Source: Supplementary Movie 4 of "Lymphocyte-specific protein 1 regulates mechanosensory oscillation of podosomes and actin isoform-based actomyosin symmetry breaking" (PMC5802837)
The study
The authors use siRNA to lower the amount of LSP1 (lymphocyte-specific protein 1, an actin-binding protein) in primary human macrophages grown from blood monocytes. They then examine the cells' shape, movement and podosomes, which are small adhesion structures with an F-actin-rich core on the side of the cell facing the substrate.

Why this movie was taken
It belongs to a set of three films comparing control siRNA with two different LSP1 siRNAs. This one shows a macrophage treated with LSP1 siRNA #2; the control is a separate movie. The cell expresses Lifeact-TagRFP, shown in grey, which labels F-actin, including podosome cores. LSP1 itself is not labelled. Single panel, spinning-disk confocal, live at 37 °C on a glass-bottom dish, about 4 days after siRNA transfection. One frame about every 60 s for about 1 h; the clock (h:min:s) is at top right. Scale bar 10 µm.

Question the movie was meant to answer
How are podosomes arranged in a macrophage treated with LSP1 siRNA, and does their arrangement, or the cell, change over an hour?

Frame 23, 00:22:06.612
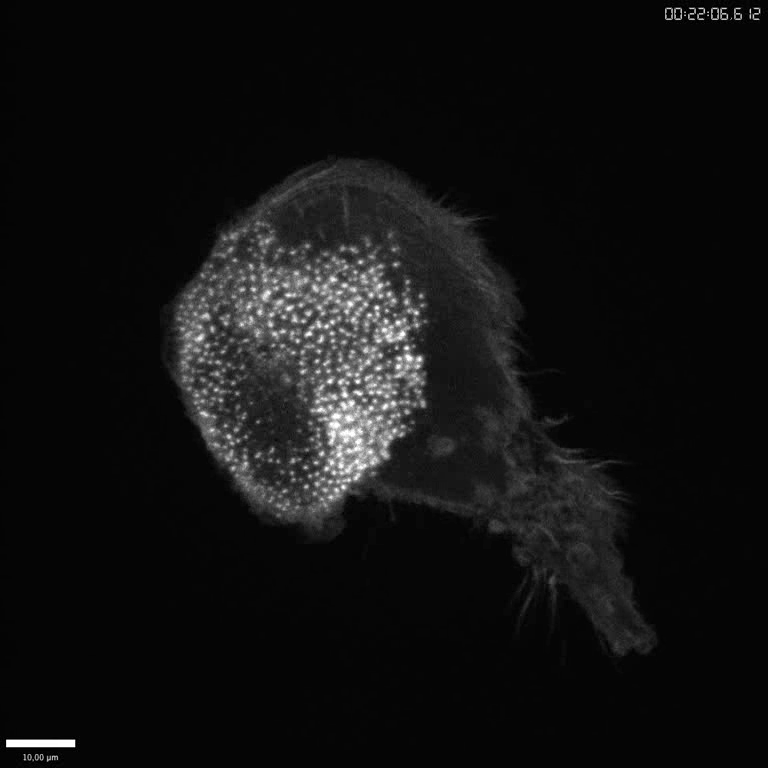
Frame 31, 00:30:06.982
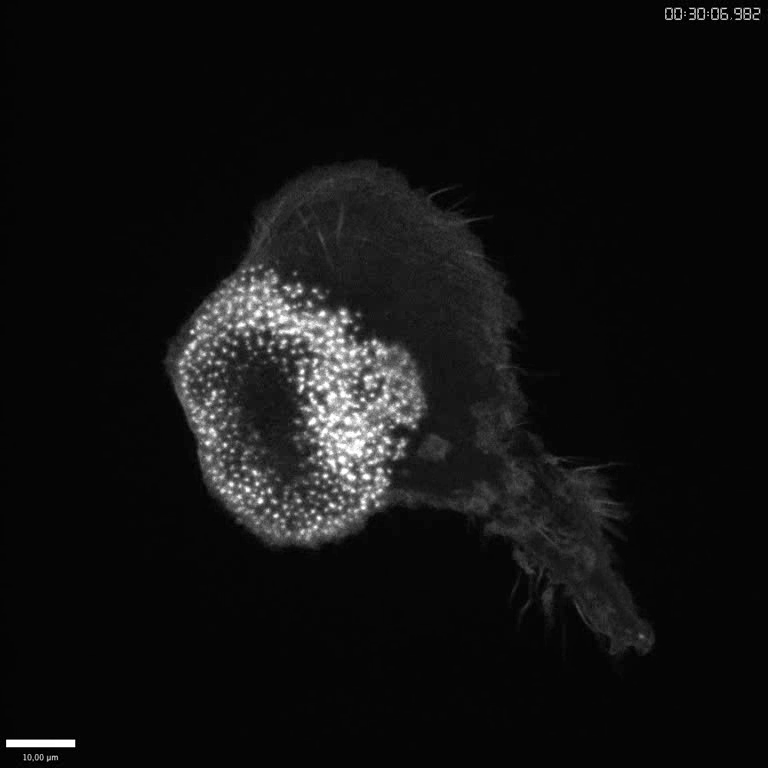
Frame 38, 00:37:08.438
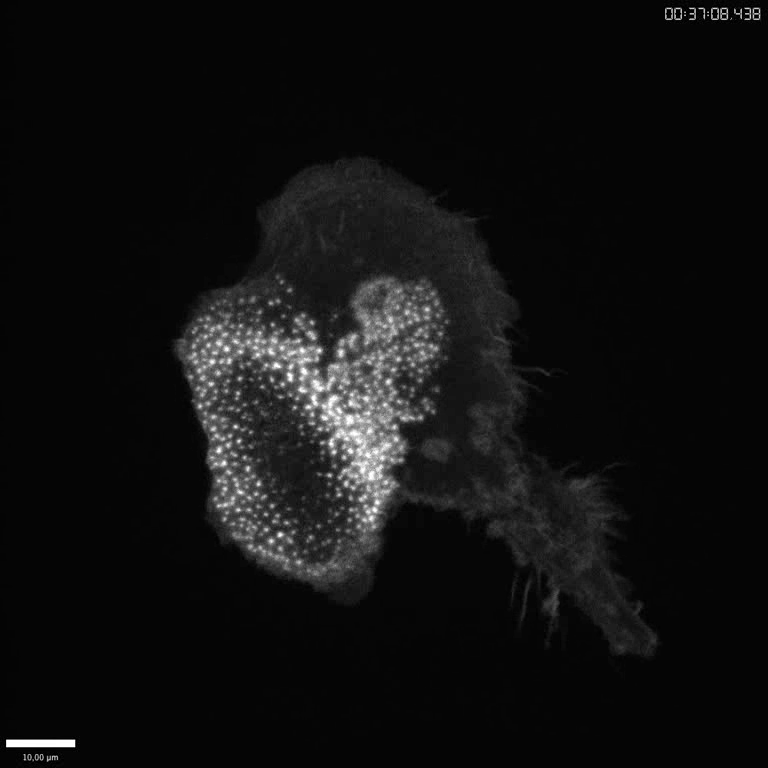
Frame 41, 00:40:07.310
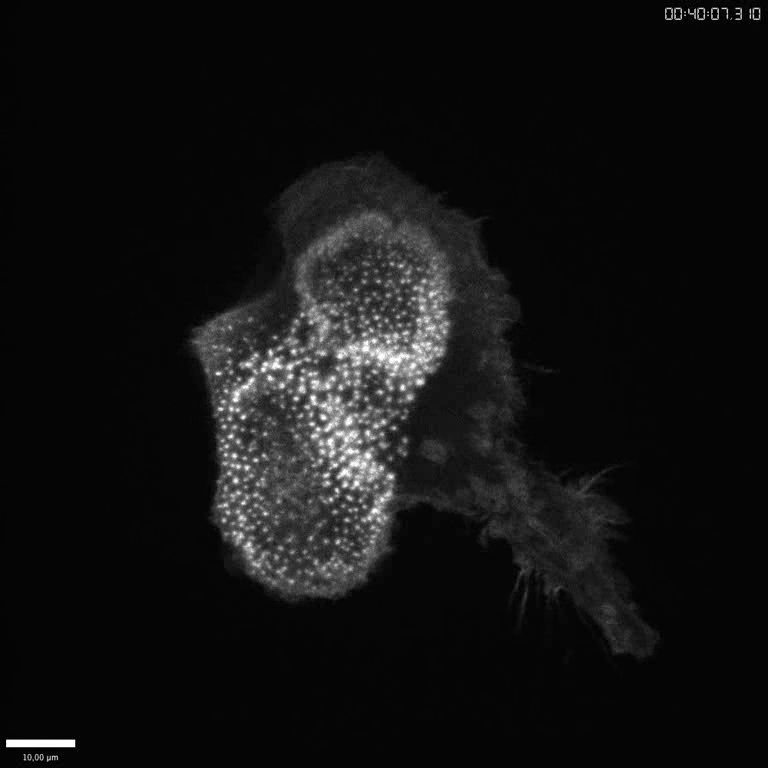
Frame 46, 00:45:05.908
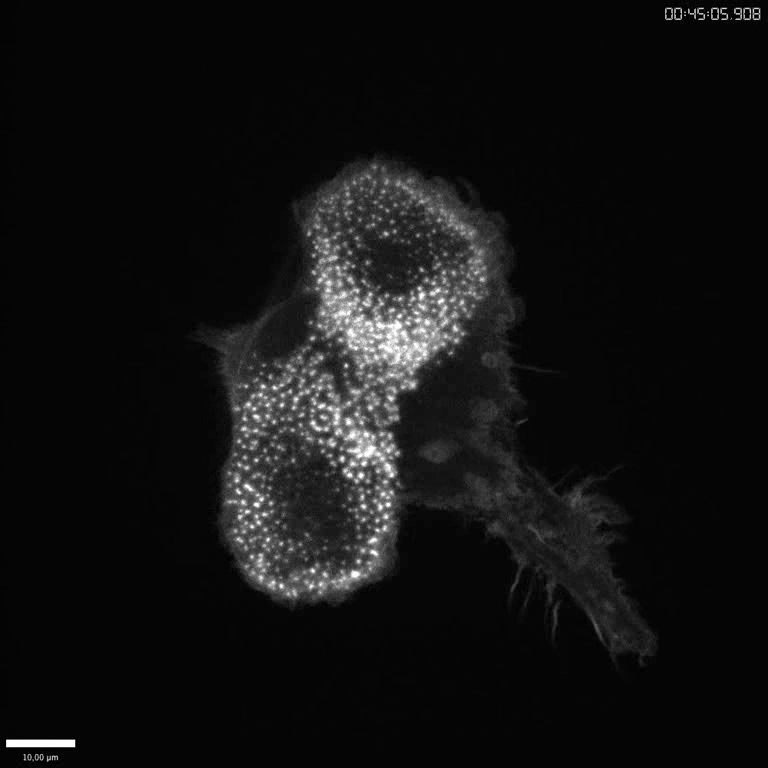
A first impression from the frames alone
A small island of cores left behind by the retreating border may be the founder of the bulge, the wave and the new field. Seen: as the border retreats, a cluster of cores a few micrometres across stays out in front, separated by notches (frames 24-25). A small projection persists at nearly the same place at frame 27. The rounded hazy bulge appears there at frames 29-31, and the ring later buds from that bulge. Inferred: the site kept some local memory, such as residual nucleators, integrins or lipid, that let it re-ignite after its surroundings had lost podosomes. The notes describe the bulge but not this continuity of place.

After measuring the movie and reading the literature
Did leftover adhesion islands seed the new field?
In one macrophage with reduced LSP1, a small group of podosomes left behind by a retreating field sat where the field soon bulged out again, but most of it vanished first, the border beside it never emptied, and the ring that became the second field started about 13 µm away, so a founder role is not shown.

The question is whether podosomes left outside a retreating field mark where it grows again, and whether they found the second field. The causal tests need ablation or integrin, WASP and PIP3 labels and cannot be run here; the tests that could be run do not establish a founder.

Seen. In one LSP1-siRNA macrophage, 13-16 cores remain projecting from the tail-facing border at frames 24-25, cut off by notches. Drift is 0.3 px or less. A minute later 14% of the area is still occupied and 2 cores remain, both against the main field. The area then refills (34%, 41%, 72%, 97% at frames 27-30) from a hazy front that is continuous with the border and wider than the island.

Is the place special? Early advance in the island's range beats most other windows of the same width (top 10%, 6% and 1% at frames 28-30), then fades to 15% and 24%; the narrower frame-27 projection is unremarkable, at 12-38%. With about four independent windows, that is a hint. The ring that becomes the second field starts at frame 38, 13.4 µm away, after the bulge has moved up the border. Island to ring is spread of one continuous patch, not a separate founding.

Other movies. Movie 3 (siRNA #1) holds evidence both ways. Islands at frames 26-28 vanish, and regrowth comes from the main border. Later a core near (308,326) stays while its field dissolves, 6-7 µm from the other field at frames 48-51, and at frame 52 a detached 22 µm2 cluster appears around it and a second survivor. This is 1 event; 2 of 10 survivor sites lie in it and 8 do not, including two nearby that died at frames 45-46. The control has no detached new cluster by the same scan, but it vacates little ground, so it is not a real test.

Interpretation. The likeliest account is that a still-active border resumed growth (70%). Memory (15%) and shared geometry (14%) remain open. Mechanism is untested: only F-actin is labelled.

Literature. The passages, Fig. 2 and Supplementary Data 1 report faster, non-directional clusters, not island fate. The nearest opened paper, PMC4179490, shows cores returning to persistent integrin sites in about 17% of cases. What remains new is the single Movie 3 event, which needs many more cells.

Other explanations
1. Local memory or seeding (about 15% for the main-movie island). For: place overlap; cores near both base positions to frame 28; and 1 event in Movie 3, where a core near (308,326) is traced back frame by frame, is detached from the main field at frames 43-51 and 6-7 µm from it at 48-51, and a 1039-px (22 µm2) detached cluster lights up at frame 52 around it and a second survivor at (303,353). A scan for new detached clusters finds this as the only one in Movie 3 with cores present beforehand; its other hits have no cores and lie mostly in dim cell-body texture. Against: most of the island vanished; 8 of 10 Movie 3 survivor sites did not ignite; two sites at (298,315) and (293,335), close to the later event, died at frames 46 and 45, before it; no marker of memory.
2. Shared geometry (about 14%): the same stretch is permissive (nearby organelles, substrate, dense rear band), so remnant and bulge both occur there. Not tested.
3. Drift, focus or splice artefact (about 1%): fixed patch, sharp neighbouring cores.

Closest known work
NEAREST: PMC4179490 (opened, passages). In dendritic cells beta2 integrin forms a persistent framework, and about 17% of sites host the return of actin cores, with more adjacent. Same: podosome cores re-use places. Differs: single cores within a stable array. Left as new: re-ignition of a detached cluster around isolated surviving cores on emptied ground (1 event).
PMC5765046 (opened, passages): new podosome rosettes arise de novo or by fission in Src-transformed fibroblasts; same in deriving a new assembly from an old one, differs in cell and structure, no remnant islands.
PMC1779809 (opened, passages): osteoclast podosome architecture; nothing on founder islands in those passages.
PMC10202956, PMC5062568 (abstracts only): waves and correlated flow within clusters, not re-ignition of emptied ground.
PMC3206032 (abstract only): adhesive ventral actin waves as spots and fronts; not macrophage podosomes.

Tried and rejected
Bump-versus-advance correlation along the border: r from -0.26 to 0 for the frames of interest, against the founder idea; but it gives only about 0.1 for the visibly growing bulge, so it lacks power. The windowed test replaced it: the visible bulge scores +1.33 µm (top 5%) for frames 30-31 but only top 15% for 30-32, and the island range gives -3.5 µm during retreat, so its power is modest. Satellite linking in a check and satellite counts in the control and main movies in a check were swamped by tail texture or dim in-field cores and are not used. The detached-cluster scan gives many coreless hits in Movie 3; only hits with prior cores were considered, which cannot estimate how often ignition occurs without survivors. Its one main-movie hit, frame 6 at (328,172) with 5 cores already there, is away from the island and was not pursued.

